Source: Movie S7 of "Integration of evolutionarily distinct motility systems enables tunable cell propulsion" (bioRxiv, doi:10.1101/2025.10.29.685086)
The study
This rod-shaped soil bacterium has two surface motility systems: A-motility (gliding, by Agl-Glt complexes that can attach to the surface) and S-motility (twitching, by type IV pili that extend and retract). The authors image single cells to ask how the two are used.

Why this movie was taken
It shows cells with both systems intact (A⁺S⁺; AglZ-YFP, PilA D71C) in a chitosan-coated microfluidic chamber with 0.9 mM CaCl₂. Left panel: phase contrast merged with AglZ-YFP (TIRF, 488 nm), which marks A-motility complexes near the surface. Right panel: the same field, PilA labelled with Atto 565 (HILO, 561 nm), the pilin of type IV pili. Both panels are in grey. One frame every 5 s; the printed clock runs from 0 to 990 s; playback about 50× real time. No scale bar is visible in the frames seen; the camera pixel was 0.120 µm, but the movie may have been resized.

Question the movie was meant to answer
Where and when are AglZ-YFP signal and labelled pili seen in individual cells, and how do the cells move meanwhile?

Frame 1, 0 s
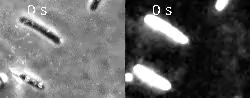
Each *Myxococcus xanthus* rod here carries two engines that can push or pull it along its long axis. In A-motility, known from earlier work, Agl-Glt complexes assemble at the leading pole with AglZ on their cytoplasmic side. Where they attach to the surface they become focal adhesions, which stay fixed on the substrate while the cell glides over them, and they come apart near the lagging pole. In S-motility, type IV pili extend from the leading pole, stick and retract, hauling the cell forward. Polarity switching by the MglA module can swap the leading pole for both systems. The movie asks whether individual cells use these engines together, alternately or one at a time.

At the start, two well-separated rods lie on the chitosan, with others at the field edges, so the main cells must move without neighbours. The upper cell shows only small AglZ-YFP specks along its body; the lower has brighter patches, including near one pole, though phase contrast may add to them. PilA fills both bodies, probably the membrane pool of unassembled pilin, and this glare would hide pili lying against the cell. Beyond the upper cell's pole I see no convincing filament, only faint haze. One frame cannot reveal movement or which pole leads.

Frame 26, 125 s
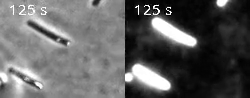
The upper cell has used one pole as its front, gliding forward about a fifth of a body length, mostly in the first minute, then nearly stopping. An AglZ-YFP cluster brightens at this leading pole by 40 s while the cell advances, as expected if A-motility complexes assemble there. A second cluster appears just behind the pole by 85 s, when the cell has already stalled; without movement past it, I cannot call it a working focal adhesion. The front also bends sideways and then straightens, so force or attachment probably acts off-axis there. Only a faint PilA streak lies beside that pole late on, too weak to count as a pilus.

The lower cell probably reversed polarity. Its strongest AglZ-YFP signal leaves the pole nearest its neighbour and appears at the opposite pole by 105 s, while the cell, after inching toward the first pole, creeps back. The shifts are tiny, and a tilting cell could mimic part of the signal change.

A third cell, at the field edge beyond the upper cell, backs out of view by just under a tenth of a body length. Its visible pole carries no AglZ-YFP cluster, as expected if that pole is lagging.

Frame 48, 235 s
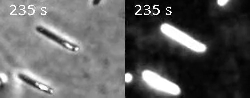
Both cells now move as A-motility predicts. The upper cell loses its earlier subpolar AglZ-YFP cluster by 145 s, then builds a stronger one at the leading pole. From about 165 s the pole veers sideways while still keeping pace with the creeping rear, and moves off its own cluster: by 190 s one AglZ-YFP spot stays on the surface where the pole lay at about 145-160 s, while a second spot rides at the tip. The body straightens by about 210 s and runs on past the same fixed spot, which is good evidence for a focal adhesion. Because front and rear advance together, the bend looks more like off-axis steering, by uneven grip or a pull, than a rear pushing against a stuck front.

The lower cell strengthens the case for its reversal: it glides steadily, about a third of a body length, with the newly AglZ-rich pole leading. Its bright patch increasingly lags behind the tip, as adhesions would.

No pilus is clearly resolved. Faint PilA haze lies on the side toward which the upper cell's front bends, so a pilus pull remains possible, but the haze has faded by about 160 s, before most of the bending, and the forward run follows without a visible filament.

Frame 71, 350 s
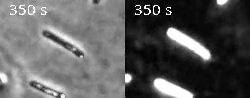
The lower cell gives the clearest A-motility here. It glides steadily, about another third of a body length, while its large AglZ-YFP cluster stays at one place on the chitosan from 235 to about 310 s. The cluster therefore slips toward midcell and shrinks, as a focal adhesion should. Fresh AglZ-YFP gathers at the leading pole, and part seems to stay behind as a new adhesion. That pole now reaches the field edge, so any pili ahead of it would be missed.

The upper cell creeps until about 275 s. Its subpolar AglZ-YFP cluster stays nearly fixed but weakens and is gone by 330 s. At 290 s a short, tapering PilA projection appears at its leading pole, the best pilus candidate so far, and the front bends toward that side. By 330 s the front has swung back, with a PilA point on the opposite side. Pili may be tugging the pole from side to side as adhesion there loosens, but no retraction is resolved and release of bending could also swing it.

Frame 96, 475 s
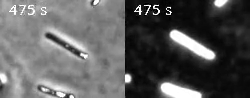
Both main cells keep moving at a pace A-motility can explain, but at different stages. The lower cell glides forward about a fifth of its body length. The AglZ-YFP deposited near its leading pole grows into a large patch that stays almost fixed on the chitosan from about 390 s, while the pole moves ahead with a separate spot at its tip. This supports the earlier suggestion of a new adhesion there. AglZ-YFP near the rear travels with the cell instead, so it is probably not anchored.

The upper cell mostly stalls at first: its front is most bent at about 375-390 s and straightens only by about 435 s. AglZ-YFP at the leading pole then enlarges and the cell advances slightly, with the cluster becoming two-part by 475 s, possibly an adhesion starting to lag behind the tip. A small PilA point sits at the pole on the bent side until about 380 s, so a short pilus may hold or pull it. The rear hardly moves during the bend, so a push from behind has little support.

The third cell probably reverses. After lying almost still with no AglZ-YFP at its visible pole, it gains a bright cluster there at 360 s, and that pole then begins to creep into the field, as a newly made leading pole would.

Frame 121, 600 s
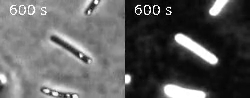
The upper cell now confirms that the two-part AglZ-YFP cluster was an adhesion starting to lag: its rear part stays nearly fixed on the chitosan while the pole advances about an eighth of a body length. A separate spot flickers at the tip, dim at 580 s and back by 600 s. The fixed cluster shrinks, probably as its complexes disassemble. The front bends sideways around 515-540 s and straightens by about 565 s. No PilA projection lies on that side, and the rear gains only slightly on the front, so a mild push against a held front is possible but unproven.

The lower cell slows to about a tenth of a body length and its body bows. Its large AglZ-YFP patch shrinks and shifts backward on the chitosan by about an eighth of a body length, opposite to the cell's movement. It is therefore no longer a simple fixed adhesion: complexes may be slipping toward the rear without grip, or the front of the patch may be coming apart. The field edge cuts across it, so I cannot separate these.

The third cell glides about a fifth of a body length farther into view. From about 500 s its pole moves off the bright AglZ-YFP cluster, which stays put at the field edge like an adhesion, and fresh AglZ-YFP gathers nearer the leading pole by 550 s. No pilus is visible ahead.

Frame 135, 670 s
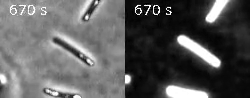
The upper cell starts another round of the A-motility cycle, replacing its old adhesion with a younger one nearer the front. It creeps forward by less than a tenth of a body length, and its older AglZ-YFP cluster stays almost fixed on the chitosan while fading, consistent with complexes disassembling. AglZ-YFP builds at the leading pole from about 625 s. By 670 s this signal is drawn out, its rear part lying close to where the tip was at 600 s, so a new adhesion is probably being left behind.

The lower cell also advances slightly. Its rear AglZ-YFP spot closes on the large patch, now nearly stationary, until the two merge, as a travelling spot carried toward a fixed one would.

The third cell moves fastest, about a sixth of a body length, and about a third faster than before 600 s. Meanwhile AglZ-YFP brightens at its leading pole, and from about 630 s that cluster stays nearly fixed while the pole edges past it. Stronger assembly at the front and faster gliding therefore coincide here, though one cell cannot show cause. No PilA filament is resolved at any visible leading pole, though short pili could be lost in the body glare.

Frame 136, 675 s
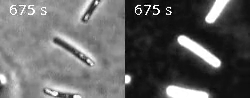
All three cells have barely changed in these 5 s, as slow A-motility would allow. The third cell creeps slightly forward while AglZ-YFP at its leading pole looks dimmer, but a one-frame dip is within the flicker seen before and does not show that complexes are coming apart. The upper cell hardly advances. Its drawn-out AglZ-YFP signal stays near the front, so the new adhesion I suggested is neither confirmed nor ruled out: the pole must first move away from it. The lower cell keeps its large patch and rear spot in place.

No cell shows a clear PilA filament or a sudden jump. The faint PilA haze along the upper cell's flanks is too diffuse to call a pilus. In other work, pili extend and retract within seconds, so a short-lived one could still be missed between frames.

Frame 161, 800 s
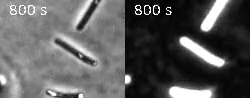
The third cell keeps gliding, about a fifth of a body length, but roughly a third more slowly as AglZ-YFP drops at its leading pole by 690 s. A faint remnant stays behind on the chitosan until about 745 s, and the pole carries no cluster at 800 s. One bright spot farther back, near the field edge, stays fixed as the body moves over it. Rear adhesions could therefore sustain A-motility, though more slowly, without a bright front cluster; no pilus is resolved ahead.

The upper cell advances by less than a tenth of a body length. Its older AglZ-YFP cluster stays fixed and brightens at 715-740 s before dimming, so my earlier reading of steady disassembly was too simple. The drawn-out polar signal breaks up without leaving a clear new adhesion. From about 760 s the front bends sideways, and in the same seconds a thin PilA filament becomes visible at the pole on that side. By 790 s it reaches about a fifth of a body length beyond the pole, the best pilus candidate so far. A pilus attached ahead is probably pulling or holding the weakly anchored pole, although shortening is not seen.

The lower cell creeps on, bowed, keeping its AglZ-YFP clusters.

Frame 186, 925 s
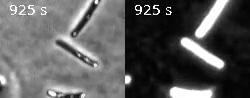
The third cell still glides steadily, about a fifth of a body length toward its neighbour. An AglZ-YFP spot appears along its body by 820 s and stays nearly fixed on the chitosan, as does the spot near the field edge. The new spot lies at the place where the leading pole carried its bright cluster at about 640-680 s, so the same adhesion was probably left there, dimmed and brightened again as the body passed over it. This strengthens the case that adhesions behind the front can sustain gliding, because the pole lacks a bright cluster until about 905 s. Fresh complexes then probably assemble there. No pilus bridges the narrowing gap.

The upper cell advances only slightly. Its PilA filament persists until about 895 s with its far end at nearly one place on the chitosan, as expected of a pilus anchored to the surface. The front stays bent toward it and straightens only as the filament fades, at about 890-930 s. That match strengthens a pilus pull or tether as the cause of the bend, though the filament fades without visibly shortening. Meanwhile AglZ-YFP builds at the leading pole by about 830 s and a second cluster appears between the pole and the older one, so its front is probably being re-anchored.

The lower cell barely moves despite keeping its large AglZ-YFP patch, though the spot at its opposite end dims. Clusters alone therefore do not guarantee movement.

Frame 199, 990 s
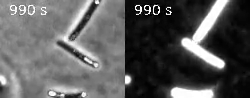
The third cell glides about another tenth of a body length over an AglZ-YFP spot that stays nearly fixed on the chitosan until 980 s, good evidence for an adhesion behind the front. It slows after about 970 s as its pole reaches the upper cell's flank. Contact may hold it back, but the spot also fades by 990 s, so lost adhesion is possible. Its polar signal turns faint and diffuse, weakening my suggestion that a strong new front cluster was forming. PilA signal finally bridges the cells, but probably as overlapping body glare rather than a pilus.

The upper cell nearly stalls while its subpolar AglZ-YFP cluster grows strongly from 960 s and the older one fades. Its front is now nearly straight with no PilA filament. Re-anchoring is likely, though without movement its grip is untested.

The lower cell barely shifts as its dimmed end spot rebrightens. Overall, A-motility explains most of the forward movement seen. Pili most likely acted on the direction of the upper cell's front, although no retraction was resolved.

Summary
M. xanthus* A-motility, known from earlier work, assembles Agl-Glt complexes at the leading pole, anchors some to the surface and drives the cell over them; type IV pili pull from the same pole. Here mainly the first process drives forward movement. The upper cell advances about one body length, mostly before 350 s, then slows to near standstill by 990 s. It repeatedly gathers AglZ-YFP at its front and leaves clusters nearly fixed on the chitosan: one from about 165 s that lasts past 235 s, another from about 475 s that still holds its place at 800 s. The lower cell probably reverses by 105 s, glides steadily past a fixed cluster at 235-310 s, then slows and bows. The third cell backs out at first, gains AglZ-YFP at its visible pole at 360 s, and glides in steadily from about 480 s until it meets the upper cell's flank after 970 s. PilA fills every body. A pilus-like filament appears at the upper cell's leading pole at about 775-895 s, and a shorter projection at 280-315 s.

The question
The movie answers it partly. For AglZ-YFP the answer is fairly clear: signal appears at leading poles (upper cell, 350 and 990 s; third cell, 360 s) and in body clusters that stay nearly fixed during gliding (upper cell, 475-600 s; lower cell, 235-310 s; third cell, 820-980 s). Movement is slow and interrupted, with stalls despite bright clusters. Labelled pili are seen only at the upper cell's front, rarely. The filament of 775-895 s reaches about a fifth of a body length, keeps its far end at nearly one place and lies on the side toward which the front bends, while the cell hardly advances. No retraction is resolved. A-motility is therefore the best-supported engine for advance, with pili probably steering or tethering the pole. Companion Movie S6, in the same kind of chamber, resolves longer filaments at a leading pole, so long exposed pili should be visible; short ones in the body glare, brief ones, or any ahead of the lower cell's cropped front could still be hidden.

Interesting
1. The upper cell's front bends sideways and straightens several times. At 280-320 and 760-900 s a PilA projection appears on the bent side with the bend and fades as it relaxes; at 165-210 and 515-565 s none is seen, and at 345-435 s only a small point. I favour a pilus pull or tether for the first two, with moderate confidence; uneven adhesion or a push from behind may cause the others. Test pilus-less and A-motility mutants, imaged faster.

2. AglZ-YFP clusters and speed are only loosely linked. The lower cell nearly stops with bright clusters, and its large patch shifts backward on the chitosan at 475-600 s. The third cell is fastest while its pole cluster is bright (600-680 s) and about a third slower afterwards, but it keeps gliding with no front cluster at 800 s. AglZ may mark assembled complexes whether or not they grip. The mismatch is fairly certain, its cause is not. Test by imaging AglZ with an outer-membrane Glt protein while measuring traction.

3. The third cell probably reversed: its visible pole retreats without AglZ-YFP until about 280 s, lies almost still, gains a bright cluster at 360 s and then leads. Confidence is moderate, because most of the cell lies outside the field. Its bright cluster spot then appears to reappear: AglZ-YFP left by the pole at 640-680 s dims and brightens again at the same place at 820 s, so adhesions may fade and recover. A wider field with labelled MglA would test the reversal.

